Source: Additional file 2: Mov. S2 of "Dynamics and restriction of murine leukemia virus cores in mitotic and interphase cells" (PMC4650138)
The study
The authors image fluorescently labelled murine leukemia virus (MLV) in live cultured cells, in interphase or arrested in mitosis, to study the early steps of infection in each.

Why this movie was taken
It is a magnified view cropped from Mov. S1, which shows interphase U/R/EMTB-mCherry cells (human U2OS osteosarcoma cells expressing the MLV receptor and a microtubule marker), unsynchronized and without drug, 75 min after infection. Viral cores carry GFP-p12 (green). The lipid dye DiD, loaded into the virus membrane, is shown in red, so a particle with both labels appears yellow. EMTB-mCherry, which binds microtubules, is shown in blue; overlap with blue can look cyan or white. Single panel, single optical slice, spinning-disc confocal. Stated rate 0.4 frames per second; 36 frames, with the printed clock running from 00:00 to 01:21 (read as min:s). Scale bar 1 µm.

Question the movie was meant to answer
How does a double-labelled virus particle inside an interphase cell behave over time, and how does its position relate to the labelled microtubule?

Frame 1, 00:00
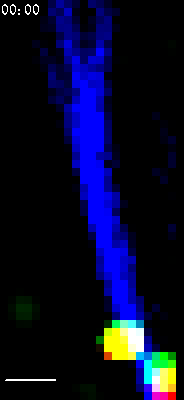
Murine leukemia virus must bring its core, the capsid with its RNA genome, from the cell surface to the chromosomes. In this interphase cell both the cytoplasm and an intact nuclear envelope lie between them, and MLV cores are known not to cross that envelope until it breaks down in mitosis [PMC3531515]. The virion binds its receptor and fuses its envelope with a cell membrane, either at the surface or after endocytosis. GFP-p12 marks the core and DiD the envelope, so a particle carrying both has most likely not fused; if it is inside the cell, it is probably in an endosome. Endosomes are known to travel on microtubules, pulled by dynein toward minus ends and by kinesins toward plus ends. The movie tests whether such a particle uses the EMTB-labelled track.

At the start, 75 min after infection, two double-labelled particles sit against or beside the same microtubule track, and their signals partly overlap with EMTB. A faint p12-only spot lies away from the track. It could be a released core or an out-of-focus virion, but in the wider recording of this cell most particles lying outside the cell also lack DiD, so an unfused, DiD-poor virion is just as possible. The track splits at its far end, the side toward the nucleus in that wider view, which suggests a bundle, though blur hides single filaments. Overlap in one slice shows proximity within a few hundred nanometres, and neither attachment nor microtubule polarity can be read yet.

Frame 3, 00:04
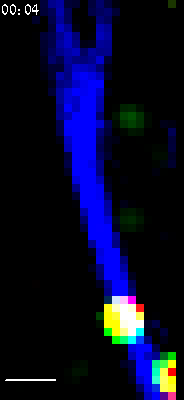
The double-labelled particle makes a short, quick run along the microtubule track toward its forked end. At 00:02, p12 is still near the starting site while DiD already lies about 0.4 µm ahead along the track; by 00:04 p12 has caught up and the two largely coincide. If the channels were exposed in sequence, the particle moved between exposures. Core and envelope are therefore probably still together, and the brief separation is not evidence of fusion.

A step of about 0.4 µm within a frame interval (2.3 s by the clock) means at least 0.2 µm/s, compatible with motor-driven endosome transport, although one step could still be confined diffusion. DiD hardly advances after 00:02, so the particle has slowed or is turning; one frame cannot show a rest. The second particle stays near the crop edge, so the track between the two is now more exposed and the whole bundle did not carry both along. Faint p12-only spots turn up in new places in each frame and cannot be linked, which suggests they move freely through the slice.

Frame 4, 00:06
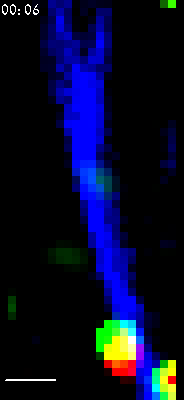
The virus particle reverses and slides back along the microtubule, away from the fork. p12 moves about 0.4 µm and DiD about 0.75 µm, so DiD again lies ahead of p12, but now on the opposite side, in the new direction of travel. An offset that flips with direction is what sequential exposures of a moving particle would give, which strengthens the view that core and envelope travel together, unfused.

Reversals are common for endosomes carrying both dynein and kinesin, and purified dynein and kinesin-3 on one artificial vesicle are enough to produce them [PMC10662051], so opposing motors could explain this one. A loosely tethered particle diffusing along the track could too, and two steps cannot separate them. The particle now hangs to one side of the microtubule, touching it with only one flank, as might be expected of an endosome held at its edge. The second particle stays put. A faint p12-only spot overlaps the track farther up, but one frame cannot show binding.

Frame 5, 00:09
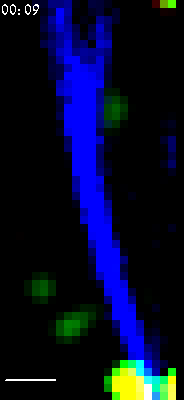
The virus particle continues its backward run along the microtubule, p12 moving roughly 0.9 µm and DiD about 0.7 µm away from the fork, until it reaches the crop edge. That is about 0.3 to 0.4 µm/s, and two successive steps in the same direction make a motor-driven run more likely than tethered diffusion, though short diffusive excursions can still look like this. The particle keeps to the same flank of the track, its edge overlapping EMTB, as a carrier endosome riding the microtubule would.

p12 and DiD now largely coincide, with only a p12 rim on the trailing side. Core and envelope therefore arrived together, which again argues against fusion. The particle has drawn close to the second one, but their signals remain distinguishable, so nothing shows that their compartments have merged.

The faint p12-only spot that overlapped the track is no longer there. A spot now lies beside the track about 1.4 µm nearer the fork, but whether it is the same one is unclear, so stable binding is not supported.

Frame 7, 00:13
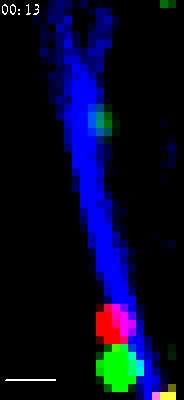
The virus particle reverses a second time and sets off back toward the fork, still against the same flank of the microtubule. By 00:11 it has edged only about 0.2 µm that way, with DiD just ahead of p12. At 00:13 the two signals stand apart, DiD about 0.9 µm ahead of p12 along the track. Again DiD leads in the new direction, so the gap probably reflects a fast run between exposures. If so, the particle covered that distance within one frame interval, at least 0.4 µm/s, which fits motor transport and opposing motors taking turns. Real separation of core from envelope remains possible in this frame alone; p12 catching up next would argue against it.

The second particle stays at the crop edge. A faint p12-only spot, possibly the same one throughout, has kept close to the upper track since 00:09, shifting back by about 0.6 µm and then forward by about 0.3 µm. This revives the possibility of loose, transient microtubule association, though chance proximity is not excluded.

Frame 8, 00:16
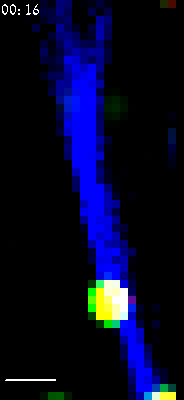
The p12-labelled core has caught up with the DiD-labelled envelope, as expected if one intact particle ran toward the fork. p12 advances about 1.3 µm along the microtubule while DiD gains only about 0.4 µm, and the two now largely coincide, leaving a thin p12 rim on the outer and trailing sides. The wide gap at 00:13 was therefore most likely motion between exposures, not core release.

The p12 displacement averages roughly 0.5 µm/s, within the range known for motor-driven endosomes. DiD's smaller step suggests that much of the run was over by the 00:13 DiD exposure and the particle then slowed or paused, perhaps as opposing motors engaged. About half of it now overlaps EMTB, so it remains close to the track.

The second particle stays behind at the crop edge, now about 2 µm away, so the two compartments are still separate. The faint p12-only spot dims and lies just off the upper track, which weakens the case for stable attachment.

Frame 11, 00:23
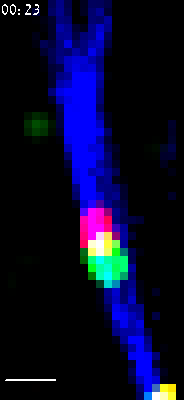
The virus particle reverses briefly, then starts a new run toward the fork of the microtubule track. At 00:18 DiD lies about 0.5 µm behind p12, toward the second particle. By 00:20 p12 has moved back to about that place, while DiD is already about 0.65 µm ahead, toward the fork. By 00:23 both have advanced about 1.1 to 1.2 µm. p12 repeatedly turns up at or just beyond DiD's last position, as expected if p12 is exposed first and one intact particle carries both labels. The wide offsets are therefore poor evidence for core release.

The final advance averages about 0.5 µm/s, compatible with motor transport, and the still-leading DiD suggests the run continues. The brief reversal probably reflects competing motors, although a tethered slip could also explain it. Track polarity remains unknown.

The particle, which has hung on one flank of the track until now, lies nearly on its midline by 00:23. The second particle stays at the crop edge. A faint p12-only spot overlaps the upper track at 00:20, but the nearest one at 00:23 lies clear of it, so stable binding remains unsupported.

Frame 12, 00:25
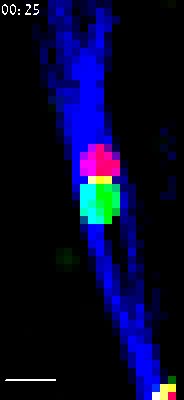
The virus particle keeps running toward the fork at a nearly steady speed, as expected while one set of motors dominates the carrier. Between 00:23 and 00:25 p12 advances about 1.2 µm and DiD about 1.35 µm, or 0.5 to 0.6 µm/s. With the previous step, this makes more than 2 µm without a visible reversal, which is hard to explain by tethered diffusion and strengthens the case for motor transport.

DiD still leads p12 by about 0.7 µm, slightly more than before. A gap that scales with speed is what a fixed exposure delay of somewhat over a second would give, so envelope and core probably still travel together.

Behind the particle, EMTB now shows two strands with a gap between them. The particle overlaps the brighter one, so that strand is the likelier track, though blur prevents certainty. Its centre now lies slightly between the strands, on the opposite side of the brighter one from where it rode before the run, so the carrier has swung around the bundle or changed filament on the way, unless the strands themselves rearranged. The second particle remains behind, and the nearest faint p12-only spot lies clear of the track.

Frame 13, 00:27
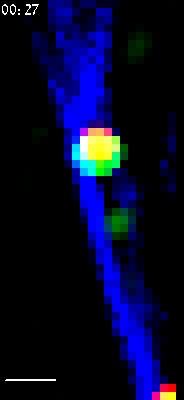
The virus particle brakes as it nears the fork, ending the steady run, probably because its motors stall, detach or meet opposing ones. DiD gains only about 0.4 µm, down from about 1.2 µm in the previous interval, so the particle has fallen to roughly 0.2 µm/s. p12 still advances about 0.9 µm, but this mostly brings it up to where DiD already was. The gap shrinks from about 0.7 to 0.2 µm as the particle slows, as a fixed exposure delay predicts, so core and envelope again appear to be together.

The slowing occurs just before the EMTB bundle widens. Microtubule crossings can hold up cargo, but that cause is a guess here. The particle still overlaps the brighter strand, while the other has faded, which supports the brighter one as its track.

A p12-only spot now lies about 1.4 µm behind, between the strands. Its origin is unclear; the particle's own p12 signal stays strong, so nothing shows the core was shed. The second particle remains at the crop edge.

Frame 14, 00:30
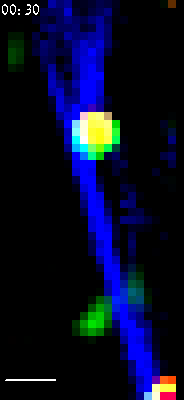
The virus particle has nearly stopped at the base of the microtubule fork, just short of where a fainter strand joins the brighter one, so the braking at 00:27 has become a slow creep. The clear V between the arms opens only about 1.5 µm farther on. p12 and DiD each advance only about 0.3 to 0.4 µm, roughly 0.15 µm/s, under a third of the speed of the earlier run. The signals now overlap almost completely, as one intact, slow-moving particle should show; only a thin p12 rim remains. Stopping where strands converge fits a carrier whose motors engage more than one filament at once, or are blocked there, but a pause before another reversal would look the same.

About 3 to 3.5 µm behind, an elongated p12-only signal crosses the track obliquely, brighter on the far side. It could be two spots, or one that moved during exposure, perhaps the one seen between the strands at 00:27. Either way, its orientation gives no support for transport along this microtubule. The second particle remains at the crop edge.

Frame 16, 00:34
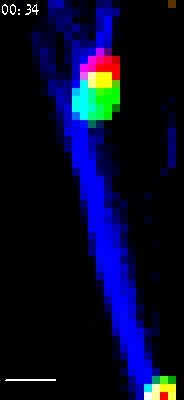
The virus particle moves on into the fork and speeds up again in the same direction, so the stop at 00:30 was a pause in one longer journey, not the start of a reversal. It first creeps about 0.25 µm by 00:32 with p12 and DiD still largely overlapping. By 00:34 DiD has jumped about 0.9 µm, close to 0.4 µm/s, and p12 only about 0.5 µm. The gap reopens to roughly 0.5 µm as speed returns, again as delayed exposure of one intact particle predicts.

The leading edge of DiD now overlaps the foot of the brighter arm, close to where the arms separate, so the carrier is probably following that arm. Motors re-engaging, or one team winning where the strands converge, could explain the restart.

Behind it, a fainter EMTB strand separates from the main one at 00:32 and is barely resolved at 00:34, so filaments in the bundle probably shift or leave focus. The elongated p12-only signal is gone by 00:32, which argues against stable binding there. The second particle remains at the crop edge.

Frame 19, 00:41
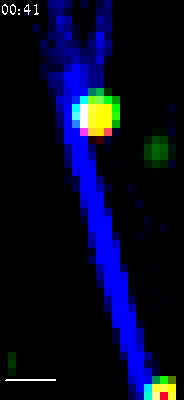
The virus particle abandons its advance into the fork and backs up, so the restart at 00:34 brought it up to the point where the arms separate but not clearly beyond. By 00:37 p12 has come forward about 0.55 µm, almost to DiD's earlier place, while DiD has already dropped back about 0.25 µm. By 00:39 both have retreated about 0.5 µm, roughly 0.2 µm/s, and by 00:41 they nearly coincide as the retreat slows, within about 0.4 µm of the 00:30 stopping place. DiD again leads in the new direction, so core and envelope are probably still together and unfused.

The retreat is slower than the earlier 0.5 µm/s run. The opposing motors may be pulling while the first set still holds on, perhaps on filaments of both arms, but a tethered slip over this short distance is also possible. The particle keeps one flank overlapping EMTB throughout.

The second particle stays behind at the crop edge. A faint p12-only spot appears at 00:41 clear of the track, giving no sign of microtubule binding.

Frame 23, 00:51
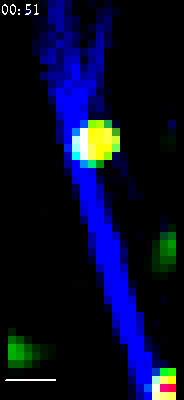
The virus particle now barely moves, creeping back from the junction at about a tenth of its fastest speed. Between 00:41 and 00:48 it slips about 0.5 µm along the microtubule, under 0.1 µm/s, and by 00:51 it has stopped. The second particle does not shift the same way, so this is not drift of the whole field. Opposing motors in near-balance could produce such a creep, but so could a tethered carrier sliding passively or the filament itself moving; this stretch alone does not show motor activity.

DiD leads p12 only slightly during the creep, as expected for one slow, intact particle. At 00:51 the small offset flips toward the fork, which may hint at another reversal but is only about a pixel. The particle keeps the same flank on EMTB even while nearly still, favouring attachment over chance contact.

The p12-only spots at 00:51 lie clear of the track, giving no sign of binding.

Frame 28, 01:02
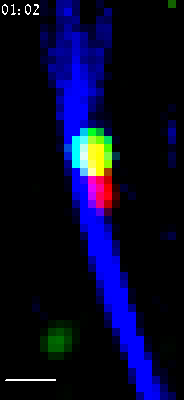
The virus particle stops creeping and begins switching direction again along the microtubule, as expected when opposing motors on one carrier trade control. The slight offset at 00:51 did precede a reversal: by 00:53 the particle has moved about 0.4 µm toward the fork. It lingers until 00:55, then DiD steps back about 0.4 µm at 00:58 and p12 joins it by 01:00. At 01:02 p12 has hardly moved, while DiD is drawn out to nearly twice its usual length along the track, back from the fork. A run starting during the DiD exposure would smear it this way; a stretched or separating membrane is possible, and p12 catching up would argue against it.

The second particle also begins moving away from the fork at about 00:58 and leaves the crop by 01:02. In the wider recording of the same cell it travels about 1 µm, with DiD leading p12, and then stays on the track, while the rest of the field shifts by less than 0.05 µm. Field drift therefore cannot explain it. The two particles step at different moments, so separate transport is likelier than sliding of the shared filament.

One p12-only spot touches the track at 00:53 but not at 00:55, so any contact was brief.

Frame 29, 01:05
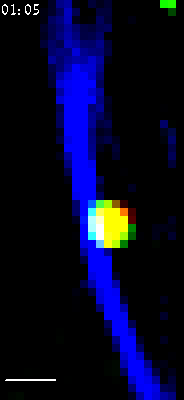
The virus particle completes a fast run back along the microtubule, away from the fork, so one set of motors has probably taken over after the long near-standstill. p12 moves about 1.5 µm in one interval, roughly 0.65 µm/s and its fastest step so far, to just beyond the leading end of the drawn-out DiD signal at 01:02. DiD is compact again and almost fully overlaps p12, so the elongation was most likely a run caught during exposure, not envelope peeling away from core. Their coincidence suggests the particle has already slowed or paused.

The fork stays near its earlier place, so sliding of the whole bundle cannot explain this step and cargo transport is the better account. The particle still touches EMTB with the same flank while most of it hangs off the track.

The p12-only spot beside the lower track has vanished, giving no sign of binding. The p12 signal at the crop edge near the fork is not a free core: in the wider recording it is the rim of another double-labelled particle that sits there throughout.

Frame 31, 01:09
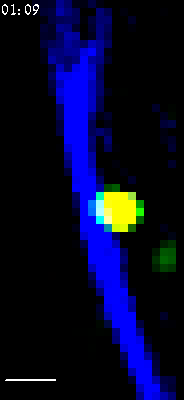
The fast run is over: the virus particle reverses slightly and then pauses on the microtubule, supporting the earlier inference that it had already slowed. By 01:07 it has moved only about 0.25 µm back toward the fork, about 0.1 µm/s, and by 01:09 it makes almost no further progress along the track. Opposing motors briefly in balance could cause this, but so could a tethered carrier recoiling after its motors let go.

Instead of sliding, the particle shifts outward by about a pixel, with DiD first on the side away from the track at 01:07 and p12 reaching that side by 01:09. That could be a carrier swinging on its attachment. EMTB just behind it also widens toward the particle's side, so filament flexing may contribute. The inner flank still overlaps EMTB, and core and envelope largely coincide, giving no sign of fusion.

A faint p12-only spot appears about 1.3 µm away, clear of the track; the particle's own p12 remains strong, so nothing shows core release.

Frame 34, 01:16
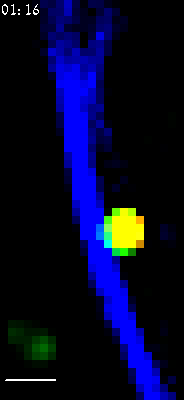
The virus particle makes a short backward step along the microtubule, away from the fork, then hovers, which suggests that neither motor team holds control for long. At 01:12 p12 has edged about 0.15 µm toward the fork, yet DiD already lies about 0.4 µm from it on the opposite side, so the particle probably reversed between exposures. p12 then closes this gap over two frames, while DiD hardly moves, and by 01:16 the signals largely coincide. This again argues against core release.

The net gain is only about 0.4 µm in 7 s, so a tethered carrier jostling on its attachment could explain this stretch as well as motors could. At 01:16 p12 sits slightly beyond DiD, a flip too small to call a reversal. The inner flank still touches EMTB, though more thinly.

The p12-only spot seen at 01:09 is gone by 01:12. An elongated one appears across the track at 01:16, well clear of the microtubule, offering no evidence of binding.

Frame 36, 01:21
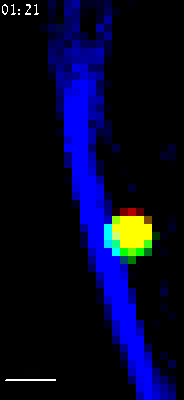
The virus particle ends the movie hovering on the microtubule, far from the fork, with neither direction of travel winning. By 01:19 p12 and DiD have each shifted by less than 0.1 µm, too little to give a direction. By 01:21 p12 has dropped back about 0.15 µm to roughly where DiD was, while DiD has barely moved. With p12 exposed first, one intact particle rocking along the track would do this. Balanced motors or thermal jostling on a tether could both be responsible. Particle and adjacent track also shift sideways together by about 0.1 µm, as attachment would predict; the rest of the cell, in the wider recording, moves far less than that, so the local filament itself probably flexes.

Across 81 s, p12 and DiD separated only transiently and always rejoined, so fusion was not seen. The fast two-way runs and pauses, with one flank on EMTB, fit an unfused virion in a motor-driven endosome, though no endosome marker or microtubule polarity is shown. The elongated p12-only signal has gone, so stable binding remains unsupported.

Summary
Before fusion, an MLV core (GFP-p12) and its envelope (DiD) travel as one particle, probably inside an endosome. Dynein and kinesins are known to pull endosomes both ways along microtubules. At 00:00 two double-labelled particles lie beside one EMTB track. The first shuttles briefly, with reversals near 00:06 and 00:13. After another short reversal, it runs about 3 µm toward the fork, on the nuclear side, at about 0.5 µm/s from 00:20 to 00:27, then nearly stops at the fork's base at 00:30. It moves on to the point where the arms separate (00:34), retreats and creeps until 00:51. At 01:02 its DiD signal is drawn out backward, and by 01:05 p12 has followed at about 0.65 µm/s. It then hovers until 01:21, ending roughly 2 µm toward the fork from where it began. Wide p12–DiD gaps, as at 00:13, accompany fast motion and close afterwards. Over the whole movie each gap predicts p12's next step (correlation about 0.9, delay about 1.2 s), so sequential exposure of one intact particle explains them better than core release. The second particle mostly stays near its site, then steps about 1 µm away from the fork and leaves the crop by 01:02.

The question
The movie answers this partly. It clearly shows one double-labelled particle moving both ways along, and staying beside or overlapping, a microtubule track for 81 s, with runs, pauses and reversals (00:13, 00:20–00:30, 01:02–01:05). A directed run of about 3 µm at about 0.5 µm/s makes motor transport likely, and the rest of the cell stays almost still, so drift does not explain it. Both labels rejoin after each gap (00:16, 00:30, 01:05, 01:21), so fusion was not seen. Attachment is inferred, since a single blurred slice shows only proximity. Motor identity, track polarity and the endosome itself are unlabelled here; a companion movie with transferrin shows that particles with both labels can lie in endosomes. The second particle behaves differently, so one particle cannot establish how common this transport is.

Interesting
1. The carrier changes sides. It lies on one flank of the track at 00:00 and 00:13 but on the opposite flank at 00:30, 01:02 and 01:21, crossing over during the run between 00:20 and 00:27. It may circle the bundle or switch filaments, or the strands may rearrange beneath it. The side change is fairly certain, its cause is not. Fast 3D or super-resolution tracking could distinguish these.

2. The fork may be a decision point. The carrier slows at its base at 00:30, moves up to where the arms separate, then returns and lingers. Motors engaging several strands could cause this, but one visit makes confidence low. Tracking many carriers at mapped crossings, with end-binding proteins for polarity and dynein or kinesin inhibition, would test it.

3. Dim p12-only signals come and go, including one crossing the track at 00:30 and another away from it at 01:02. They could be released cores, DiD-poor virions or out-of-focus particles. In the wider recording most particles outside the cell lack DiD too, so absence of DiD alone does not show fusion. Fusion-defective envelope controls with volumetric imaging could separate these.

